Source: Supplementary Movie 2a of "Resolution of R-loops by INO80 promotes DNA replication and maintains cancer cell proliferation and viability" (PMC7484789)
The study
The authors ask how human cancer cells deal with R-loops (RNA:DNA hybrid structures formed during transcription), and whether the INO80 complex has a part in this. They use knockdown, RNase H1 overexpression, DNA fibre labelling, imaging and artificial tethering of proteins to one genomic site.

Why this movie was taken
It is the tethering condition of a live-cell assay. Human U2OS cells carrying a 256-copy LacO array were co-transfected with LacI-eGFP-INO80E (green; LacI binds LacO, so it marks the array and brings the INO80E subunit there) and RBD-DsRed (red; the hybrid-binding domain of RNase H1, used to report R-loops). This file is the two-colour merge; Movie 2b shows red alone, and Movies 1a and 1b are the LacI-eGFP control. Imaging began 24 h after transfection, as Z stacks every 6 min. The full experiment ran about 25 h; which part these 46 frames cover is not stated. No clock or scale bar is visible in the first and last frames.

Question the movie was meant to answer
How does the red reporter signal at the green-marked array behave over time when INO80E is tethered there?

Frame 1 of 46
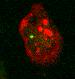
This U2OS cell carries 256 LacO repeats at one genomic site, and LacI-eGFP-INO80E binds them, concentrating an INO80 subunit on a defined stretch of chromatin. INO80 is an ATP-dependent remodeller that slides nucleosomes and can exchange histones; tethered INO80E probably recruits other subunits, though this movie cannot show that. R-loops form when nascent RNA re-pairs with its template DNA, displacing the other strand, and cells remove them with RNase H and helicases. RBD-DsRed binds the hybrids without cutting them, so its gain or loss at the array over time tests whether local INO80E changes R-loop levels.

At the start the array is occupied: the fusion forms one compact focus, with weaker eGFP around it that is probably unbound nuclear protein and so roughly marks the nucleus. The pale tint of the focus is not good evidence of hybrids. In the reporter-only movie of the same cell the array site is only about 1.3 times as bright as its immediate surroundings and has no separate reporter focus, so the array starts with little RBD-DsRed beyond the general nuclear level. Most reporter lies elsewhere, spread through the cell and concentrated in several large bodies away from the array. These could be nucleoli, where a single RNase H1 hybrid-binding domain is known to accumulate (PMC10639055), or DsRed aggregates. Reporter brightness alone therefore cannot be read as hybrid abundance, and the array must be judged against its surroundings.

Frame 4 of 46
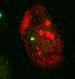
The array stays occupied by LacI-eGFP-INO80E, and its shift from a pale, mixed focus to an eGFP-dominated one comes mainly from brighter eGFP, not from lost reporter. eGFP at the array rises by about 15% over these four frames (about 18 minutes if each frame is one stack). Reporter measured alone dips slightly with its surroundings over the first three frames, then is highest in the fourth, at about 1.8 times the local level, just when the merge looks least mixed. There is thus no sign of R-loop clearance here, and a weak, brief reporter gain is as likely as focus or noise. Tint in the merge is a poor guide to hybrids at this array. The reporter bodies elsewhere remain bright.

The array and reporter bodies drift largely together, as expected if the whole cell moves or changes shape. The focus now looks faintly two-lobed, which could be array chromatin reshaping but is close to the pixel limit. A neighbouring cell's bright eGFP focus, probably another occupied array, appears at the field's edge.

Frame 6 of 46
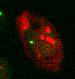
The array turns pale and mixed within one frame and stays so in the next, but this is eGFP dimming, not returning reporter. LacI-eGFP-INO80E still marks one compact focus, about 15 to 20% less bright than before, while reporter measured alone falls and is only about 1.2 to 1.5 times its surroundings, without a focus of its own. Hybrids at the array are therefore no higher than earlier, and the eGFP dip could be a focus change. The two lobes have also merged, so they are weak evidence for chromatin reshaping.

The clearer change is in cell shape. The reporter-rich region along one side broadens and rounds up, while the dim lobe beside it draws back and the array and inner bodies shift the same way. The inner bodies keep roughly their arrangement, as expected of structures held in one nucleus. The side region deforms more freely and lies outside the eGFP haze that marks the nucleus, so it is probably cytoplasmic reporter rather than hybrids on chromatin.

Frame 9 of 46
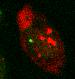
The tethered array carries almost no reporter beyond the general nuclear level in this interval. LacI-eGFP-INO80E holds one compact focus in every frame, and its tint changes from frame to frame, but reporter measured alone stays nearly constant at the array, about 1.2 to 1.5 times its immediate surroundings and within about 20% of the typical level in the eGFP-marked nucleus. No reporter focus coincides with it. The tint changes are therefore not hybrids forming and resolving, and with so little signal to begin with a further loss would be hard to see.

The three main reporter bodies keep their brightness and spacing. Such stability fits nucleoli or DsRed aggregates, and cannot tell them apart. A fainter reporter strand between the array and the end away from the swelling shortens to a small spot at a steady distance from the array, probably a smaller site reshaping or tilting out of the imaged depth.

The reporter-rich side region keeps changing: it swells outward and a small dark gap, hinted at earlier in the interval, becomes clear within it. A vacuole or large vesicle excluding soluble RBD-DsRed, or a fold, would fit, which favours cytoplasm, though a separate overlapping cell remains possible.

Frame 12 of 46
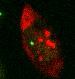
The cell narrows and tapers, and its nucleus seems to narrow with it. The array and the three main reporter bodies move the same way along the cell but draw closer across it, the gap between the array and the nearest body shrinking by about a quarter. Cytoskeletal tension squeezing the nucleus would do this, though a tilt of the nucleus would look similar. Closer spacing is therefore no evidence that the array is joining a hybrid-rich compartment.

LacI-eGFP-INO80E keeps the array compact and eGFP-dominated. Reporter measured alone is barely above its surroundings in the first two frames, then rises to about 1.7 times the local level in the last, with a weak spot at the array. One frame could be noise or focus, but it is a small gain rather than a loss. The main bodies stay bright.

The reporter-rich side region changes from a rounded swelling to a wedge. The dim eGFP haze around array and bodies now looks bordered by reporter along one flank and at both ends, which strengthens the cytoplasmic reading. The dark gap is gone by the next frame, which argues against a lasting vacuole: a transient fold or focus change fits as well. Faint reporter spots sharpen near the array, but need to persist before they count as new hybrid sites.

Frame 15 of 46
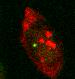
The array now shows a weak but repeated reporter signal, while the cytoplasm redistributes around a fairly stable nucleus. LacI-eGFP-INO80E stays bound, and reporter measured alone is about twice its immediate surroundings at the array in all three frames, including the one in which the merge looks eGFP-dominated. A few more hybrids or RBD-DsRed molecules held at the array would fit; part of the contrast comes from darker chromatin close by.

The reporter-rich wedge narrows and dims and its tip pulls back by the last frame, while RBD-DsRed brightens along the array-side flank and at the opposite end, leaving a more continuous rim around the eGFP haze. Cytoplasm flowing from a thick region to thinner ones as the cell changes shape would explain this, with no change in hybrids, though a shift in the imaged depth could contribute. The rim further supports soluble cytoplasmic reporter.

Inside, the three main bodies keep their brightness and arrangement. Of the faint spots noted earlier, those between array and bodies blur away, and the pair toward the opposite end is reduced to one. That one sits where a small spot or streak has lain relative to the array since the start, so it is probably a stable smaller site.

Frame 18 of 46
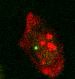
The cell shortens at its wedge end, then its nucleus shifts toward the opposite end. The wedge tip pulls back in the first step, while the array and main reporter bodies move mostly in the last, keeping nearly the same spacing. That is how structures carried in one nucleus should move; cortical contraction and cytoskeletal pulling could drive it, though some stage drift is possible. In the last frame the opposite end extends again, RBD-DsRed brightens there in a patch and a small bulge forms on the array-side flank. This probably reflects locally thicker cytoplasm rather than new hybrids.

LacI-eGFP-INO80E stays bound, and the weak reporter focus fades into its background: measured alone, reporter at the array goes from about twice its surroundings to about 1.4 times. The array itself dims only slightly, and much of the change is the nearby nucleoplasm brightening, so this is a loss of contrast more than a clearing of hybrids.

The single faint spot toward the opposite end persists in every frame and travels with the nucleus, so it is probably a real, smaller reporter-rich nuclear site, of unknown identity. A second spot between it and the array is seen only in the last frame of the interval.

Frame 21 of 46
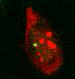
The cell reverses its last shift: the end opposite the wedge pulls back in the first step, the wedge tip extends again over the interval, and the array and main reporter bodies move toward the wedge with nearly unchanged spacing. Cytoskeletal forces carrying the nucleus would explain this, though stage drift may add to it. The flank bulge flattens, and the bright patch at the opposite end spreads into a crescent, then dims while the main bodies stay bright. Such redistribution supports soluble cytoplasmic RBD-DsRed there.

LacI-eGFP-INO80E stays on the array, and reporter there comes and goes: measured alone it is about 1.7, 1.3 and 1.6 times its surroundings, and in the last frame it forms the brightest focus at the array so far. This focus leans toward the near flank of the cell. The reddish fringe that the merge shows on the opposite side, facing the nuclear interior, is not matched in the reporter alone, so it is probably a compression or alignment effect, not a hybrid site beside the array.

The second small spot blurs, then returns near its earlier place for two frames beside the persistent one. It is probably another nuclear site moving in and out of focus rather than new hybrid formation.

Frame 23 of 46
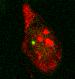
The cell pushes its margin outward beside the array, then carries its nucleus toward the wedge. The new flank protrusion is pointed in the first step and rounded in the second, when the wedge tip extends and the array and main reporter bodies shift the same way with nearly unchanged spacing. Actin-driven protrusion and cytoskeletal pulling are likely, with possible stage drift.

LacI-eGFP-INO80E remains on the array. The focus dims to a pale mixed spot, then becomes brighter and eGFP-dominated with a yellowish tint. eGFP and reporter at the array dip and recover together, reporter contrast falling to about 1.2 times the surroundings and returning to about 1.7, and the nearest main body softens in the same frame. A focus change explains this better than eGFP release or a burst of hybrids. The recovered reporter focus in the second frame again coincides with the array, so reporter loss is not shown.

The two smaller nuclear spots no longer separate cleanly: one fades, then an elongated streak remains, probably through nuclear tilt or focus. RBD-DsRed at the opposite end regathers into brighter patches, consistent with cytoplasmic redistribution.

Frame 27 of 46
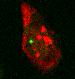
The array loses its reporter contrast within this interval. LacI-eGFP-INO80E stays bound, and eGFP is brightest at the end, but reporter measured alone goes from about 1.6 times its surroundings in the first two frames to 1.2 and then to slightly below them in the last, the weakest so far. The main bodies stay bright, so this is neither bleaching nor a general focus loss, and it shows that eGFP light leaking into the reporter channel adds little here. Hybrids at the array could really have fallen, but only one frame reaches this low, so it cannot yet count as clearance.

The cell draws its array-side flank into a smoother edge. The rounded protrusion narrows to a thin RBD-DsRed strip joining the wedge, then becomes a brighter rim as reporter at the opposite end settles into a crescent. Retracting protrusion and redistributing cytoplasm would explain this without new hybrids. The nucleus shifts slightly toward the wedge, carrying the array and main bodies together.

The two smaller nuclear sites, one initially lost in a streak, are faintly separate by the middle of the interval and distinct at the end, near their earlier places relative to the array. Recurrence there supports persistent structures passing through focus.

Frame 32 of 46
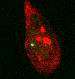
Reporter returns to the array, so the low that ended my last note does not last. LacI-eGFP-INO80E remains bound, and reporter measured alone rises from about 1.3 times its surroundings to a clear focus at 1.9 times in the third of these five frames, then falls back to about 1.3. If each frame is one stack, the rise and fall take some 20 minutes. Hybrids could form and resolve on that scale, but focus and noise could also contribute. Several faint spots near the array appear only in the last frame, too briefly to count as new hybrid sites.

The cell spreads its rounded end while its tapered end stretches thinner, reaching the edge of the field. The cytoplasmic RBD-DsRed crescent disperses in the first step, and by the later frames reporter forms a broad rim past the largest nuclear body. Cytoplasm spreading over a larger area would explain this without hybrid loss, since the main bodies stay bright.

The array and the persistent smaller nuclear site move toward the rounded end, farther than the main bodies, which keep their own arrangement. The nucleus is therefore probably deforming or tilting, not just being carried along. The array stays about the same distance from the nearest body, so it is not joining it.

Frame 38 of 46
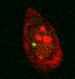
The cell draws in its tapered end and becomes more compact. The thin, reporter-rich process shortens and broadens through the interval, its RBD-DsRed dims, and by the last frame reporter lines the array-side flank and brightens as a crescent at the opposite end. Retraction, probably driven by actomyosin contraction, would spread cytoplasm out of the taper and along the cell margin, with no change in hybrids required.

In the nucleus, the three main bodies keep their arrangement. The largest goes from oblique and elongated to irregular, then rounder, which could be nuclear tilt or two adjoining parts shifting. The faint spots near the array last one more frame, then blur into mottled signal, so they were not stable hybrid sites; the persistent smaller site toward the opposite end remains, though dimmer at times.

LacI-eGFP-INO80E stays bound. Reporter measured alone stays about 1.3 to 1.5 times its surroundings for the first five frames, then forms a sharper focus, about 1.75 times, in the last. The compact yellow-green spot that ends the interval therefore carries more reporter, not less. Hybrids at the array, if they change at all, are rising slightly here despite tethered INO80E.

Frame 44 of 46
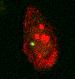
The array keeps a small reporter focus through the whole interval. LacI-eGFP-INO80E stays bound and changes in tint, but reporter measured alone stays about 1.4 to 1.9 times its surroundings in all six frames and centred on or beside the eGFP focus, the longest such run so far. Hybrids that persist at the array would fit, with no clearance under tethered INO80E; a change in nuclear depth as the cell rounds up could also sharpen the focus. In the penultimate frame eGFP dips while reporter stays high and the nearest reporter body softens, so the paler tint is not a burst of hybrids; a focus shift is likely. The array elongates for about two frames, which could be chromatin reshaping or tilting, but it does not last.

The cell narrows slightly, and its array-side margin indents beside the nucleus with a small bulge next to it. The bulge then shrinks, while a gap in the cytoplasmic rim is still visible at the end; local retraction is likely. RBD-DsRed at the rounded end spreads out, then regathers into a crescent, again fitting mobile cytoplasmic reporter. The three main bodies keep their arrangement, though the two nearest each other touch in several frames and separate again. The persistent smaller site alternates between streak and spot, probably through tilt or focus.

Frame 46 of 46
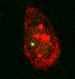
The movie ends with the array still occupied and its reporter not cleared. LacI-eGFP-INO80E first forms a broader, eGFP-dominated focus, then a compact yellowish one, but reporter measured alone is the same in both frames, about 1.6 times its surroundings, so the tint change is eGFP. The small focus at the array thus lasts to the end and is a little clearer than in the first frames. It remains weaker than in the LacI-eGFP control cell, where reporter at the array averages nearly three times its surroundings. That difference fits INO80E holding hybrids low from before imaging began, but with one cell of each kind it could equally be cell-to-cell variation.

The cytoplasm evens out around the nucleus. The gap in the array-side rim fills in the first step, while the crescent at the rounded end thins and extends along the opposite flank, which bulges outward. Mobile cytoplasmic reporter explains this without hybrid changes.

The main bodies persist; two appear bridged at the end, as they have intermittently for several frames, perhaps through tilt or blur. The smaller nuclear site blurs, then sharpens, again fitting a persistent structure passing through focus. A reporter spot at the tapered margin appears only in the last frame, so its identity is unknown.

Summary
RBD-DsRed binds RNA:DNA hybrids, so its signal at the LacO array tests whether tethered INO80E changes local R-loop levels. If each frame is one stack, the 46 frames span about 4.5 h. LacI-eGFP-INO80E occupies the array in one compact focus throughout. Reporter measured alone is weak there from the start and is not progressively lost. It is hardly above its surroundings over frames 5–11, forms an intermittent weak focus from about frame 12 (1.1 h), drops to background once in frame 27 (2.6 h), and is a small focus in every frame from 37 to 46 (3.6–4.5 h).

Three main reporter bodies and a smaller site persist beside the array throughout, the latter first as a spot or streak. Meanwhile the cell remodels: a rounded, reporter-rich swelling (frame 9, 0.8 h) becomes a wedge, extends as a thin taper by frame 32 (3.1 h), and is drawn in by frame 38 (3.7 h). Cytoskeletal forces probably drive this, moving and deforming the nucleus. The peripheral reporter redistributes with cell shape, outside the eGFP haze that marks the nucleus, so most of it is probably soluble and cytoplasmic, not hybrid-bound.

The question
With INO80E tethered, RBD-DsRed at the array is low and fluctuating, with a modest rise rather than a loss. In the reporter-only Movie 2b it averages about 1.4 times its immediate surroundings in the first ten frames and 1.6 times in the last ten. The nearby nucleoplasm brightens too, so only part of the rise belongs to the array. Tint in the merge misleads: it follows eGFP brightness more than reporter, and the apparent loss in frames 3–4 was brighter eGFP.

The stronger contrast is with the control. In the LacI-eGFP cell (Movies 1a and 1b) reporter at the array averages 2.9 times its surroundings and stays a clear focus in nearly every frame, against 1.5 here. eGFP leaking into the reporter channel is unlikely to explain this, since the INO80E array can be brightly eGFP-labelled and show no reporter focus. This fits INO80E keeping hybrids low at the array, already established when imaging began 24 h after transfection; the movie does not show the clearing itself. It is one cell per condition, with different reporter and LacI-fusion levels, so many cells are needed. Other work agrees that INO80 helps prevent R-loop build-up in human cells (PMC10613258), although embryonic stem cells lose R-loop signal without it (PMC12865974).

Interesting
1. The three main reporter bodies persist for all 46 frames, and two of them touch intermittently from frame 39 on. A single RNase H1 hybrid-binding domain fused to GFP is diffuse in nucleus and cytoplasm and enriched in nucleoli (PMC10639055), which favours nucleoli, but DsRed aggregates remain possible and the body nearest the tapered end lies at the edge of the eGFP haze. A nucleolar marker, a hybrid-binding mutant of RBD, RNase H1 expression and Pol I inhibition would separate these. Three-dimensional imaging would show whether the contact is fusion or tilt.

2. The array stays compact, elongating only briefly, and never joins a main body as the nucleus deforms. Tethered INO80E may not open this chromatin on a large scale. I am fairly sure of the compactness, but not of its cause, because small changes are unresolved. Measure array volume against LacI-eGFP and a LacI-VP16 activator, and check recruitment of other INO80 subunits.

3. The array's reporter rises and falls over tens of minutes, with a peak in frame 30 only three frames after its lowest point. Hybrids forming and resolving could do this, or focus and noise. In nucleolar R-loop foci, a related sensor regains half its signal within 25 s of bleaching (PMC10639055), so frames 6 min apart sample occupancy rather than single binding events. Faster three-dimensional imaging, with transcription blocked or RNase H1 expressed, would tell.

